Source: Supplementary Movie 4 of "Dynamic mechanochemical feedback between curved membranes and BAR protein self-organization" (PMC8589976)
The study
The authors make a synthetic, fluorescent supported lipid bilayer on a stretchable silicone (PDMS) sheet. There are no cells. Stretching the sheet and slowly releasing it pushes excess lipid out of the flat bilayer as tubes and buds. Protein is then injected into the buffer above, and membrane and protein are filmed by spinning-disk confocal microscopy.

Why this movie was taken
It is a control in which 1 µM fluorescent Neutravidin (Alexa 488) is injected instead of Amphiphysin. The bilayer is DOPC:DOPS:DOPA 3:2:1 with 0.5% rhodamine-labelled lipid. Left: lipid. Right: Neutravidin. The movie covers the time before and after injection. Bilayer lies inside the hexagonal pattern, a lipid monolayer outside it. Insets magnify the small boxed regions (green, lipid; magenta, protein). Focus was adjusted by hand, slightly above the bilayer plane. The printed clock runs from 0 to 1090 s. Scale bar 5 µm.

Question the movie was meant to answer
Where does the Neutravidin signal appear after injection, and do the lipid structures change in shape or position over time?

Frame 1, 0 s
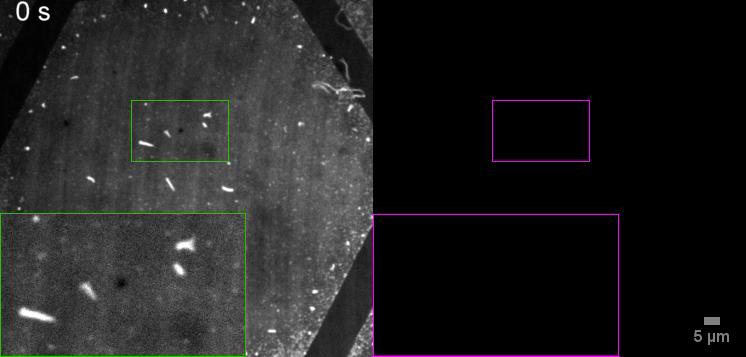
The system is a synthetic lipid bilayer supported on stretchable silicone, with no cells or energy source. When the stretched sheet is released, the support shrinks under a membrane that can hardly be compressed in area, so surplus lipid is expelled as tubes and buds that can stay connected to the flat bilayer. DOPS and DOPA make the membrane strongly negative. In other work, Amphiphysin's crescent-shaped BAR domain binds such membranes electrostatically, and its amphipathic helix inserts into them, stabilising or generating curvature. Neutravidin has neither feature, and no biotinylated lipid is listed to capture it, so this control asks whether simply adding a fluorescent protein coats or reshapes the tubes.

The membrane has already been shaped mechanically: rhodamine lipid shows a continuous flat bilayer carrying scattered rods a few micrometres long, probably tubes, and round spots that are probably buds. Rods outshine the bilayer because they stack more membrane into each spot; their true diameter is probably below optical resolution. Longer, curled lipid strands lie near the hexagon's border, and bright puncta crowd the monolayer outside it. The Neutravidin channel is dark over flat and curved membrane alike, as expected before injection, giving the baseline for both protein signal and tube shape.

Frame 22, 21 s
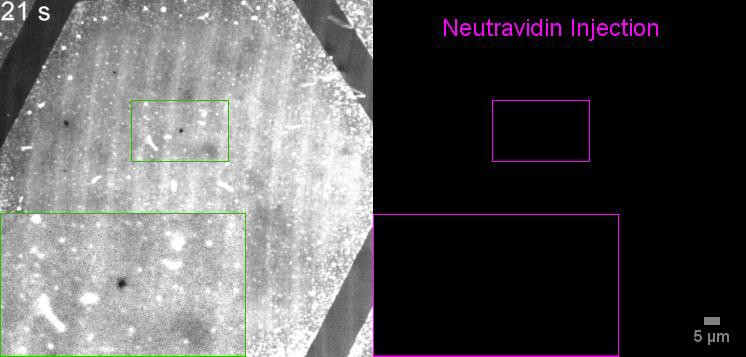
The tubes behave as soft, tethered membrane fluctuating in the buffer: before injection, each keeps roughly its place on the bilayer while its orientation changes within seconds. The longest tube in the inset swings about one end, and its neighbours alternate between rods and compact spots, probably as they tilt out of the focal plane. Thermal motion of tubes anchored at one point probably explains this, so pivoting or apparent shortening cannot later be credited to protein. Some spots I read as buds may simply be tubes seen end-on.

Injection is marked by 18 s. The abrupt whole-field rise in rhodamine signal, partly reversed by 21 s, is too fast and uniform for added lipid and probably reflects refocusing or altered exposure; the many small puncta now visible may be buds it reveals. The tubes re-emerge near their earlier sites, the longest pointing a new way. Neutravidin remains undetected on flat membrane and tubes alike, but it may not yet have mixed down to the bilayer.

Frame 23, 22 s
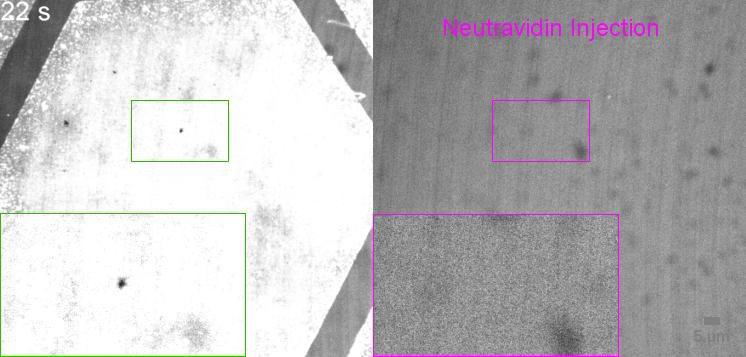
The Neutravidin channel flashes across the whole field, but nothing shows that the protein has reached the membrane, let alone bound it. Its signal goes from undetectable to a nearly even haze within about a second. The haze crosses the bilayer, the lipid-poor hexagon border and the monolayer without tracing their outlines, so it could be a plume of dissolved protein swept in by injection flow, or stray light admitted during injection; diffusion over millimetres would be far too slow. No tube or bud shape stands out. One sharp spot shines just outside the inset, probably a fluorescent particle. The sharp lipid-poor spot in the inset has no visible protein counterpart, whereas the broad dim patch near the inset's corner appears in both channels, so it probably reflects the optics rather than protein exclusion.

Rhodamine now saturates across the bilayer and hides its tubes, so their disappearance is not evidence of collapse. It had already saturated at 18–19 s while the protein channel was dark, so the two brightenings probably have separate causes. Strands still visible near the border show that some lipid structures survived injection.

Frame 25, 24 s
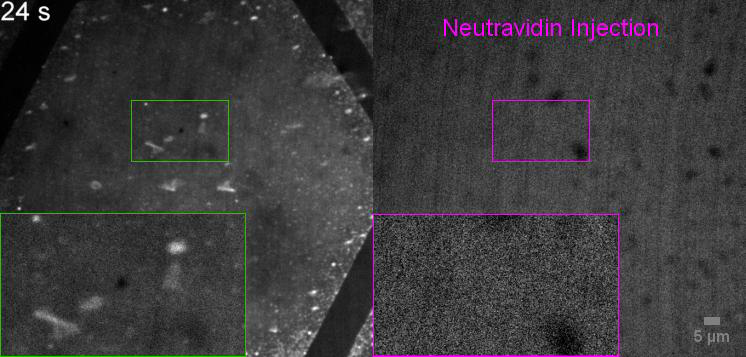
The tubes have survived the injection disturbance, with no protein visible on them, although whether Neutravidin has reached them is still unclear. As the rhodamine saturation clears, the longest tube, its short neighbour and the pair beyond them reappear close to their earlier sites, confirming that their disappearance was optical rather than collapse. They keep moving and look blurred at 24 s: the longest tube is bent at 23 s and straighter at 24 s, while the upper member of the pair goes from an oblong to a compact spot and the lower to a faint blur, by tilting through focus or by shortening. A small ring below the inset may be a curled tube or a larger bud with a resolved rim.

The Neutravidin channel remains an even haze, with no rods, spots or ring picked out even now that lipid shows where they are, so any binding is below detection. Its signal halves within the second, far too fast for dissolved protein to diffuse away, so the earlier rise is a poor measure of delivery.

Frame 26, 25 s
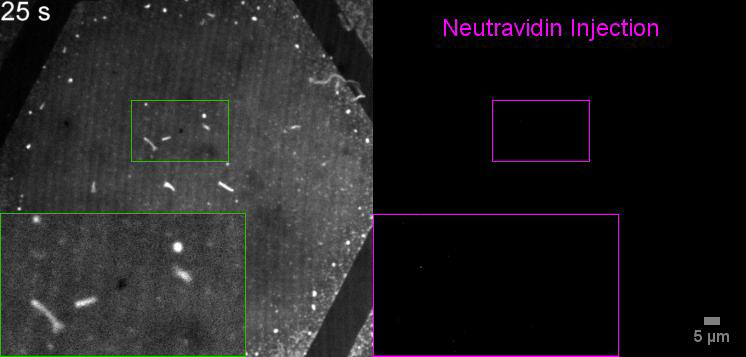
One tube of the inset pair now looks rounded up, while the evidence that Neutravidin has reached any tube has gone. The upper member, a rod about 3 µm long at 17 s, is a round spot about 1.4 µm across. It may have pulled back into a bud, where bending energy is lower, perhaps helped by the jolt of injection; an upright tube would look the same, and it looked round for a moment at 15 s. The longest tube is a bent rod, its short neighbour and the pair's lower member are short rods, and the curled border strand persists. The ring below the inset now appears as a short rod, so it was probably a defocused tube.

The Neutravidin haze drops from the whole field to almost nothing within a second, leaving flat bilayer, tubes and monolayer equally dark. Bound protein should have left outlines, so the flash was either stray light or a plume that flow swept past. Stray light does not explain the rhodamine saturation: the lipid-poor border kept the same brightness relative to the bilayer with and without the flash, as refocusing or exposure would give. The protein may not have mixed down yet, or may be too dim for this display.

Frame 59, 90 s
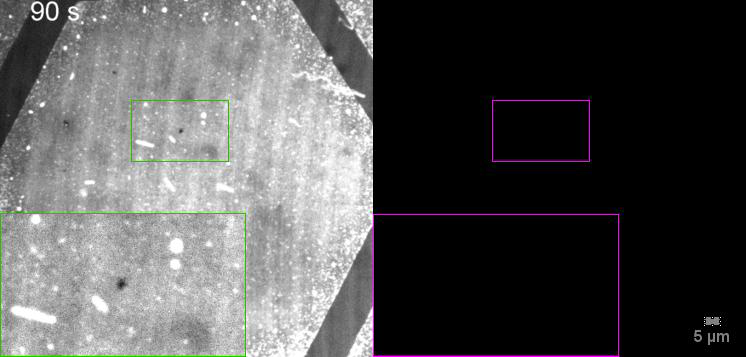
Surplus lipid is probably relaxing from tubes into buds before any protein can be detected. The lower member of the inset pair is a rod about 2.5 µm long at 38 s and a round spot about 1.1 µm across from 39 s onward. The upper member has stayed round since 25 s, widening slightly from about 1.4 to 1.6 µm. A tube can retract into a bud because that lowers its bending energy; two tubes standing upright this steadily would look the same, but are less likely when their neighbours swing so freely.

The longest tube bends, looks short at 60 s and is a rod of about 6 µm again at 90 s, so that shortening was tilt. Its short neighbour simply pivots, and the border strands loop and separate while staying attached.

Neutravidin remains undetectable on flat and curved membrane alike over a minute after injection, so this rounding needs no visible protein. Rhodamine saturates again at 75–80 s with the protein channel dark, which shows that such swings come from focus or exposure; the tubes' apparent thickening at 90 s has the same origin.

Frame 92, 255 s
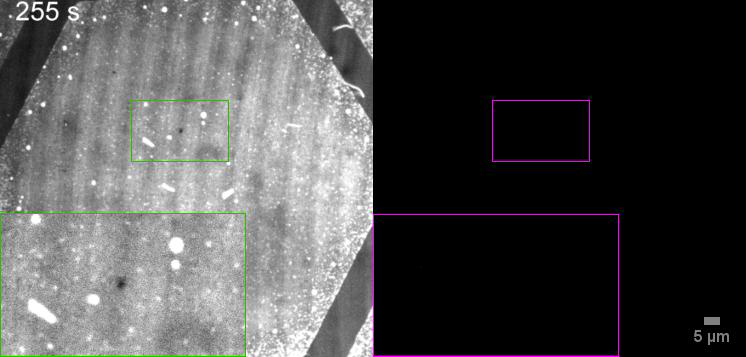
The surplus lipid is slowly relaxing from tubes into shorter, rounder structures, with no Neutravidin detectable on it. The longest tube keeps swinging about its site but shortens from about 6.5 to 4.7 µm, and because it stays short through several orientations, tilt alone explains this poorly.

Its short neighbour fluctuates between rod and compact forms until 145 s, then stays round or slightly oval from 170 s. A further tube, below the inset toward the hexagon's edge, was a rod of up to 3.5 µm in the first 45 s and is now a steady round spot. The inset pair remains round throughout, strengthening the retraction reading over upright tubes. Probably each tube pulls back to lower its bending energy, taking in water as it widens or returning some lipid to the bilayer; in a protein-free recording from the same study, tubes likewise relax to buds. Relaxation is uneven: another tube below the inset looks like a spot at 145 s but is a rod again at 255 s, and the border strands keep writhing.

With Neutravidin still undetected on tubes, buds and flat bilayer, this rounding probably reflects passive membrane mechanics, not protein-driven remodelling.

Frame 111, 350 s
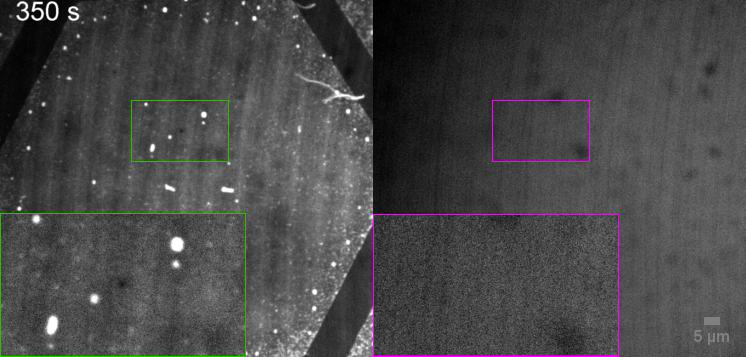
Neutravidin is probably now reaching the membrane as dissolved protein without visibly gathering on it. Its signal emerges near 275–285 s and climbs steadily to 350 s, unlike the transient flash at 22 s, as expected if injected protein mixes slowly downward. The side away from the signal's dim edge brightens first, which could reflect a concentration gradient or uneven illumination. The haze crosses bilayer, lipid-poor border and monolayer without outlining any tube or bud; its fixed dim patches, shared with rhodamine, come from the optics, since they shift against the bilayer.

The longest tube keeps pivoting and goes on shortening: it is mostly a rod of about 4 µm until 330 s and about 3.5 µm after that, also slightly thicker, although its short oval at 350 s may be tilt. Its rounded neighbours hold their sites and border strands keep writhing. A curled lipid thread beside the inset drifts some 25 µm away between 275 and 315 s, so it has probably torn loose. Fainter bilayer and puncta probably reflect bleaching or focus.

The rounding before 255 s preceded detectable protein, supporting passive relaxation.

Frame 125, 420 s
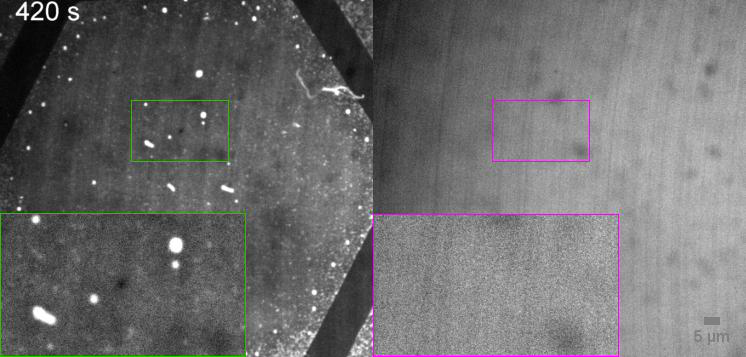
Neutravidin keeps accumulating over the membrane, probably as dissolved protein mixing downward, yet it neither picks out nor reshapes the lipid structures. Its signal climbs at a nearly constant rate until about 395 s, then more slowly, but remains a haze across bilayer, lipid-poor border and monolayer, with no tube or bud outlined. Weak binding hidden under this background cannot be excluded.

The longest tube extends again to about 3.5 µm and swings through several orientations, so its oval form at 350 s was tilt; even so, it no longer reaches the 4 µm or more that it usually showed before 330 s. A tube below the inset likewise becomes compact from 375 to 395 s, then elongates again, while its neighbour pivots. The rounded pair stays put.

A bright lipid body appears above the inset at 375 s and is seen at shifting positions later. It probably is a detached vesicle or lipid aggregate drifting in the buffer, since an anchored bud should hold its site. Rhodamine dims until 395 s and then recovers, so focus explains the fluctuation better than bleaching.

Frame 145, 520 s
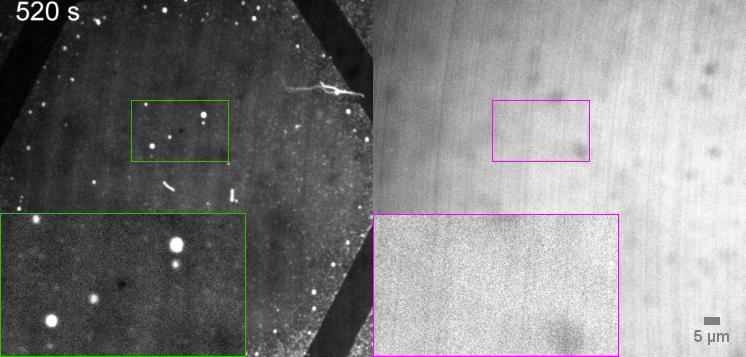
Neutravidin continues to build up as a haze above the membrane, and the tubes keep fluctuating on their anchors without gathering it. Its signal rises gradually to 520 s and still crosses bilayer, border and monolayer evenly, outlining none of the rods or spots that rhodamine shows. As this background grows, it could hide more weak binding.

The longest tube pivots as a rod of about 3 µm, alternates with compact forms, then is round at 505 and 520 s. It has recovered from such forms before, so this may be tilt rather than completed retraction. The two tubes below the inset argue for caution: both are compact at 505 s, yet are thin rods again by 520 s, so neither had permanently rounded up. The rounded inset structures hold their sites.

A border strand stretches nearly straight at 505 s while staying attached, probably through fluctuation or slight flow. Bright bodies appear at changing places above the bilayer and vanish, supporting free vesicles or aggregates in the buffer.

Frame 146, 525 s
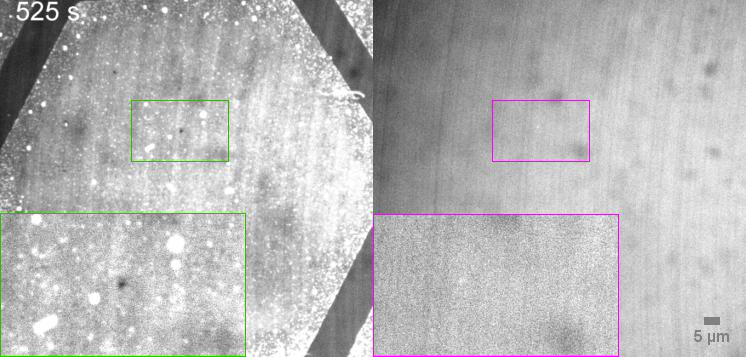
Neutravidin still behaves like dissolved protein rather than a membrane coat, and the longest tube shows that it had not fully retracted. Rhodamine brightens across the bilayer and monolayer within 5 s, revealing many small puncta, which probably means focus moved closer to the membrane. Over the same interval the Neutravidin haze dims slightly. Membrane-bound protein should have brightened with the lipid, whereas fluid sampled nearer its boundary could dim, although separate exposure changes could also explain the mismatch. Apart from one very faint spot in the inset, the protein outlines nothing: no tube, bud or lipid-poor border.

The longest tube, round at 505 and 520 s, is a short rod again, apparently about 3 µm, so tilt explains that rounding better than lasting retraction. The two tubes below the inset turn from rods into broad blobs at the same sites, and the border strand looks shorter and curled. Given the refocus and near-saturation, these are probably tilt and defocus. The other rounded inset structures stay put, and the new puncta are probably small buds revealed rather than formed.

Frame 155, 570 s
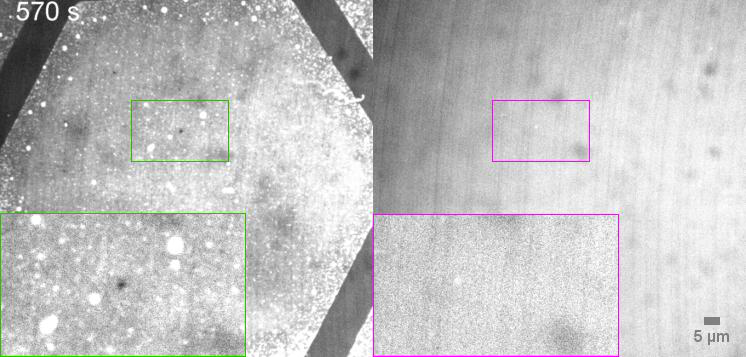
Neutravidin now shows its first clear local signal, a small spot that picks out none of the tubes or rounded buds. It is faint at 525 and 540 s and clearest at 570 s. Once the dim patches shared by both channels are used to correct for drift between them, the spot falls on the sharp lipid-poor spot in the inset to within about half a micrometre, so protein may be adsorbing to silicone exposed at a bilayer defect; an aggregate lodged there is also possible. It shows best when rhodamine lipid is bright and is lost around 550–560 s as lipid dims, suggesting it lies near the bilayer plane.

The haze moves oppositely, strongest near 555 s when flat lipid is dim, which supports mostly dissolved protein above the membrane.

The longest tube pivots between round and rod forms, ending oval, and both tubes below the inset return as sharp rods, confirming that their 525 s blobs were defocus or tilt. The rounded structures hold their sites.

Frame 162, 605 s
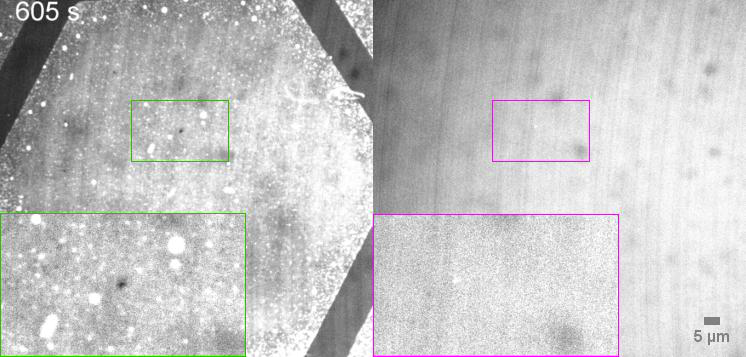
Neutravidin's local deposits now look tied to defects in the bilayer plane, while protein elsewhere remains a haze. The inset spot sharpens at 590–600 s, just as rhodamine lipid saturates across the bilayer and the haze dims, then fades into the stronger haze by 605 s as lipid dims. Focus moving onto the membrane and back probably explains this, so it is not binding and release. The spot still aligns with the inset's lipid-poor defect, about 8% brighter than the haze around it. Averaged over 570–605 s, two other lipid-poor specks outside the inset also carry protein, each about 4% above the haze, which strengthens adsorption to exposed silicone or to debris embedded there. Tubes and buds carry no such excess.

The tubes survive these focus changes and keep fluctuating. The longest is broad and roughly horizontal at 580 s, then an upright rod of about 3 µm at 605 s, while one below the inset becomes a slender rod again. A round spot near the hexagon's edge also elongates, supporting my early caution that some apparent buds are tilted tubes. The border strand extends while staying attached.

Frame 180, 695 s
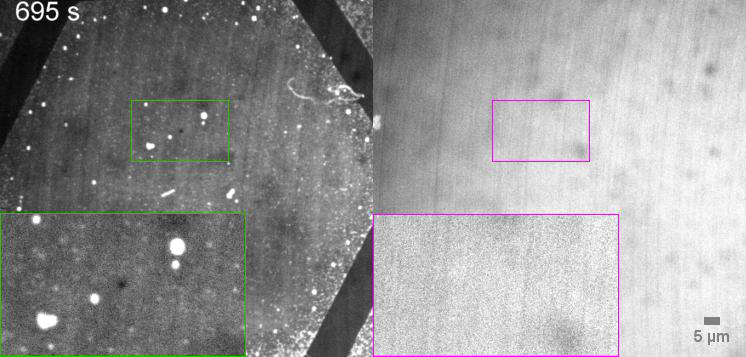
Neutravidin remains a nearly steady haze over the membrane, and its brightest object is now one moving freely in the buffer. A compact Neutravidin-rich body appears by 645 s, brightens by 665 s and has crossed about 20 µm to the field's edge by 695 s. Travel in one main direction suggests weak flow rather than diffusion, so the body is probably a protein aggregate. It has no clear lipid counterpart, and it is neither a coated tube nor an anchored bud. The small deposit at the lipid-poor defect fades as rhodamine lipid dims, again fitting focus rising off the bilayer.

The tubes below the inset persist as pivoting rods; one is compact at 680 s but slender again by 695 s. The longest becomes round at 650 s, a rod of 3–3.5 µm at 665–680 s, then a broad, lobed form. Tilting and bending explain these quick swings, but the rod it returns to is now only about twice as long as wide, so slow retraction probably continues beneath them. The other rounded structures hold their sites, and the border strand straightens, then loops while attached, without visible protein-driven remodelling.

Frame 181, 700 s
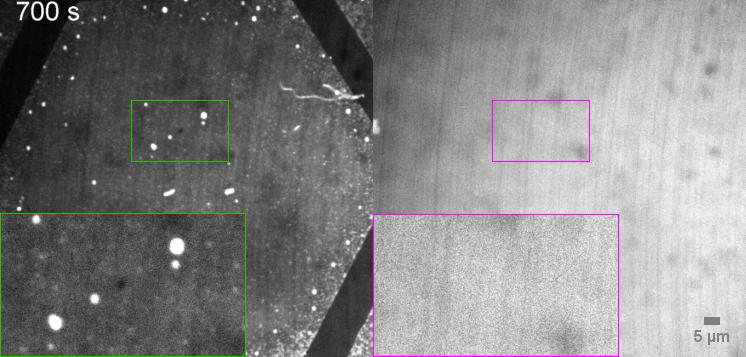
The anchored lipid tubes keep fluctuating, and dissolved Neutravidin neither coats nor reshapes them. The longest tube goes from a broad, lobed form to a compact oval about 2 µm across within 5 s. Tilting or folding explains this better than retraction, since it has recovered from similar forms before. Of the tubes below the inset, one curves slightly and looks shorter, while the other swings nearly horizontal; both keep their sites. The looped border strands open into long, wavy lines but stay attached, as expected for flexible membrane moved by thermal motion or weak flow. The other rounded inset structures stay put.

Neutravidin remains a haze with no tube or bud outlined. Its bright aggregate lingers at the field's edge, shifting only 1–2 µm, so the flow has probably weakened there or the aggregate has caught on something, although the edge cuts off its path. Both channels dim slightly and small lipid puncta fade, which probably reflects focus or exposure rather than loss of lipid or protein.

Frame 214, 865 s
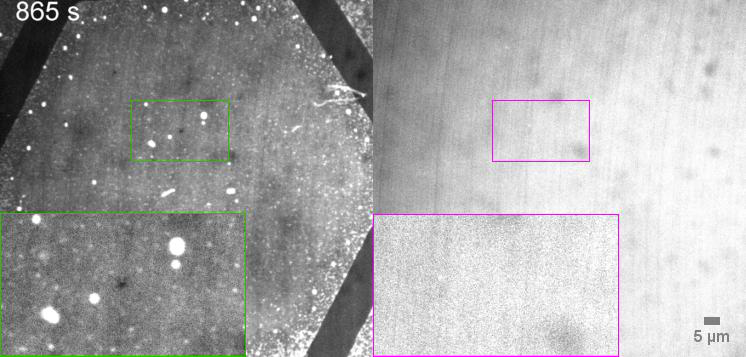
Dissolved Neutravidin has returned to its earlier level above the bilayer, and the tubes and buds displace it rather than gather it. The haze falls after 695 s and stays low as rhodamine brightens toward 780 s, probably because focus moves onto the membrane, then recovers by 805–865 s to what it was at about 550–690 s. This suggests that the protein had already mixed fully rather than still accumulating. Averaged over 715–865 s, the inset's longest tube, its rounded neighbour and the largest bud are each about 2% darker than the haze around them, as expected if their membranes keep dissolved protein out; a protein coat should have made them brighter.

The longest tube re-forms a rod of about 3 µm at 755 s, becomes round at 810 s and oblong by 865 s, so its oval at 700 s was not full retraction, although its rods are now short and thick. One tube below the inset shortens, then returns as a slender rod, while the border strands contract and spread again.

The small Neutravidin deposit is clear again from 720 to 810 s and stays on the lipid-poor defect, as a fixed adsorbed patch or lodged aggregate should. The drifting aggregate is gone by 715 s, probably carried out of view.

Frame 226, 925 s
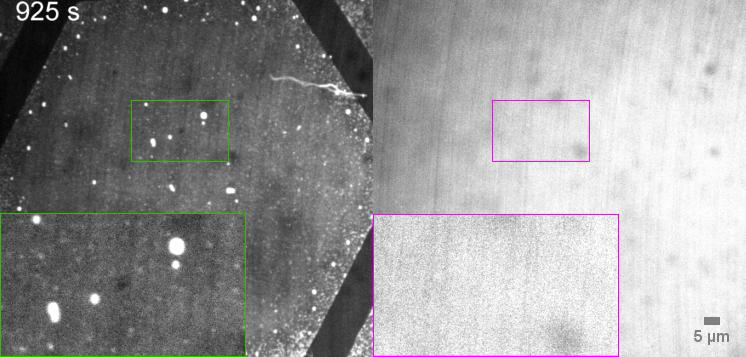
The border lipid strand unfolds further over the bilayer, probably releasing length stored in loops rather than growing. Its tangled strands reach about 16 µm at 865 s, extend inward from 885 s and form a wavy line about 30 µm long by 925 s, still anchored at the border. Weak flow or thermal motion could straighten such a floppy tube; its apparent gaps at 905–915 s probably lie out of focus, since the line is continuous again by 925 s.

The inset's longest tube keeps pivoting as a stub of about 3 µm, less than twice as long as wide, so it has retracted a long way without becoming a full bud. The two tubes below it alternate between rods and ovals at fixed sites; the left one still reaches nearly 5 µm, so relaxation remains uneven. The rounded structures stay put.

Neutravidin stays a nearly steady haze, outlining neither the strand nor any tube or bud. Its level matches that of about 550 s, so the protein above the membrane has been on a plateau, although near-saturation could hide weak binding.

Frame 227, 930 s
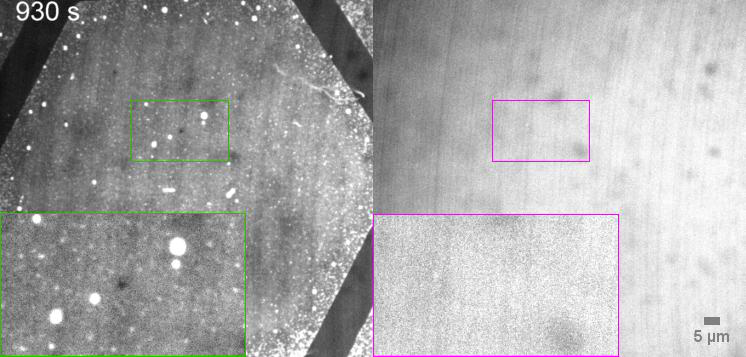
The flexible lipid strand is probably floating above the bilayer, tethered near the hexagon's border, rather than lying flat on it. Within 5 s it fades from a bright line to a faint, wavy one while flat bilayer lipid brightens and small puncta sharpen. Focus moving down onto the membrane explains this opposite change better than lost lipid, since the faint strand still spans much of its earlier path.

The anchored tubes keep pivoting. Below the inset, one swings from a slanted short form to a horizontal rod of about 4 µm, and its neighbour turns from a broad horizontal form to a slanted rod. The inset's longest tube becomes more oval, while the rounded structures hold their sites. Changes this fast and varied fit tilt and thermal rotation, not tube growth or retraction.

Neutravidin haze dims slightly as bilayer lipid brightens, again as expected for mostly dissolved protein, and outlines no tube, bud or strand.

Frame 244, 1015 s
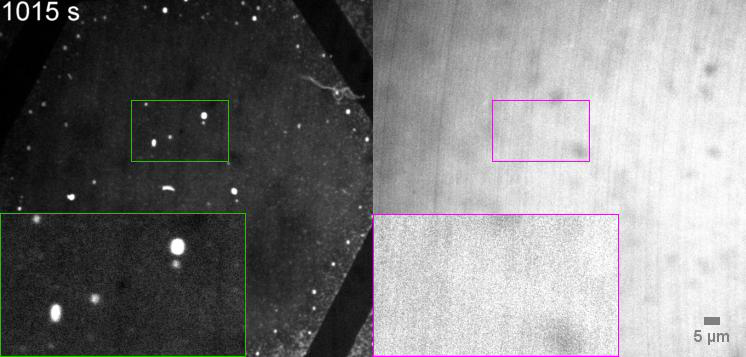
The anchored structures reach different heights above the bilayer, as expected if the release expelled surplus lipid in packets of different size. From 985 to 1015 s flat lipid dims strongly and small puncta vanish, including most of those crowding the monolayer, probably as focus rises. The largest rounded inset structure and the three main tubes stay bright, whereas its small companion and a neighbouring bud fade, suggesting these sit lower or hold less lipid.

The tubes keep pivoting at fixed sites. The left tube below the inset goes from a compact spot at 945 s to a curved rod of about 4 µm by 1015 s, so it kept most of its length. Its right neighbour has not: it reached over 6 µm early in the movie and is now about 3 µm long and 2 µm thick. At least two border strands bunch at 945 s, then separate, straighten and curl while attached. A bright lipid body seen from 1010 s has moved about 6 µm by 1015 s, so it is probably a vesicle or aggregate drifting in the buffer.

Neutravidin haze is slightly brighter while flat lipid is dimmer, again fitting dissolved protein, and outlines none of these structures.

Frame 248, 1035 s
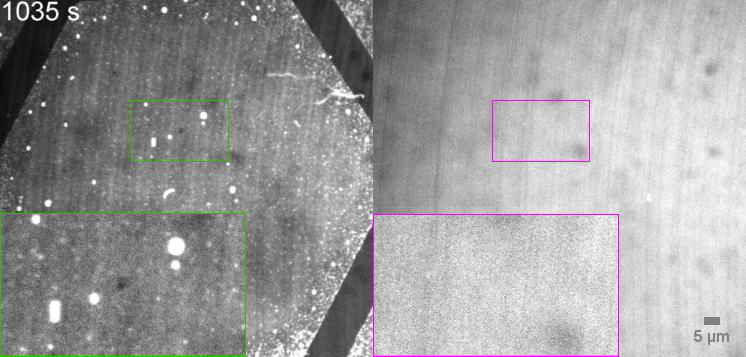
The surplus lipid stays anchored and mobile, and one of the previous bodies is now clearly unanchored. The lipid body that appeared at 1015 s shifts by roughly 5 µm within 5 s, then wanders back and forth by a few micrometres, as Brownian motion of a vesicle or loosely tethered aggregate would produce; one-way flow fits less well.

As flat lipid brightens, probably because focus drops back to the bilayer, the dim companion buds regain their brightness at unchanged sites, confirming that they were defocused rather than lost. A spot between the inset and the border strands becomes a curved rod about 2–3 µm long, again consistent with a tilted tube. The longest inset tube is a short upright rod by 1035 s, the left tube below straightens and then hooks, and border strands cross and spread.

Neutravidin haze dims slightly, still consistent with dissolved protein. A compact protein spot appears at 1035 s with no clear lipid counterpart, probably a passing aggregate; no tube or bud is outlined.

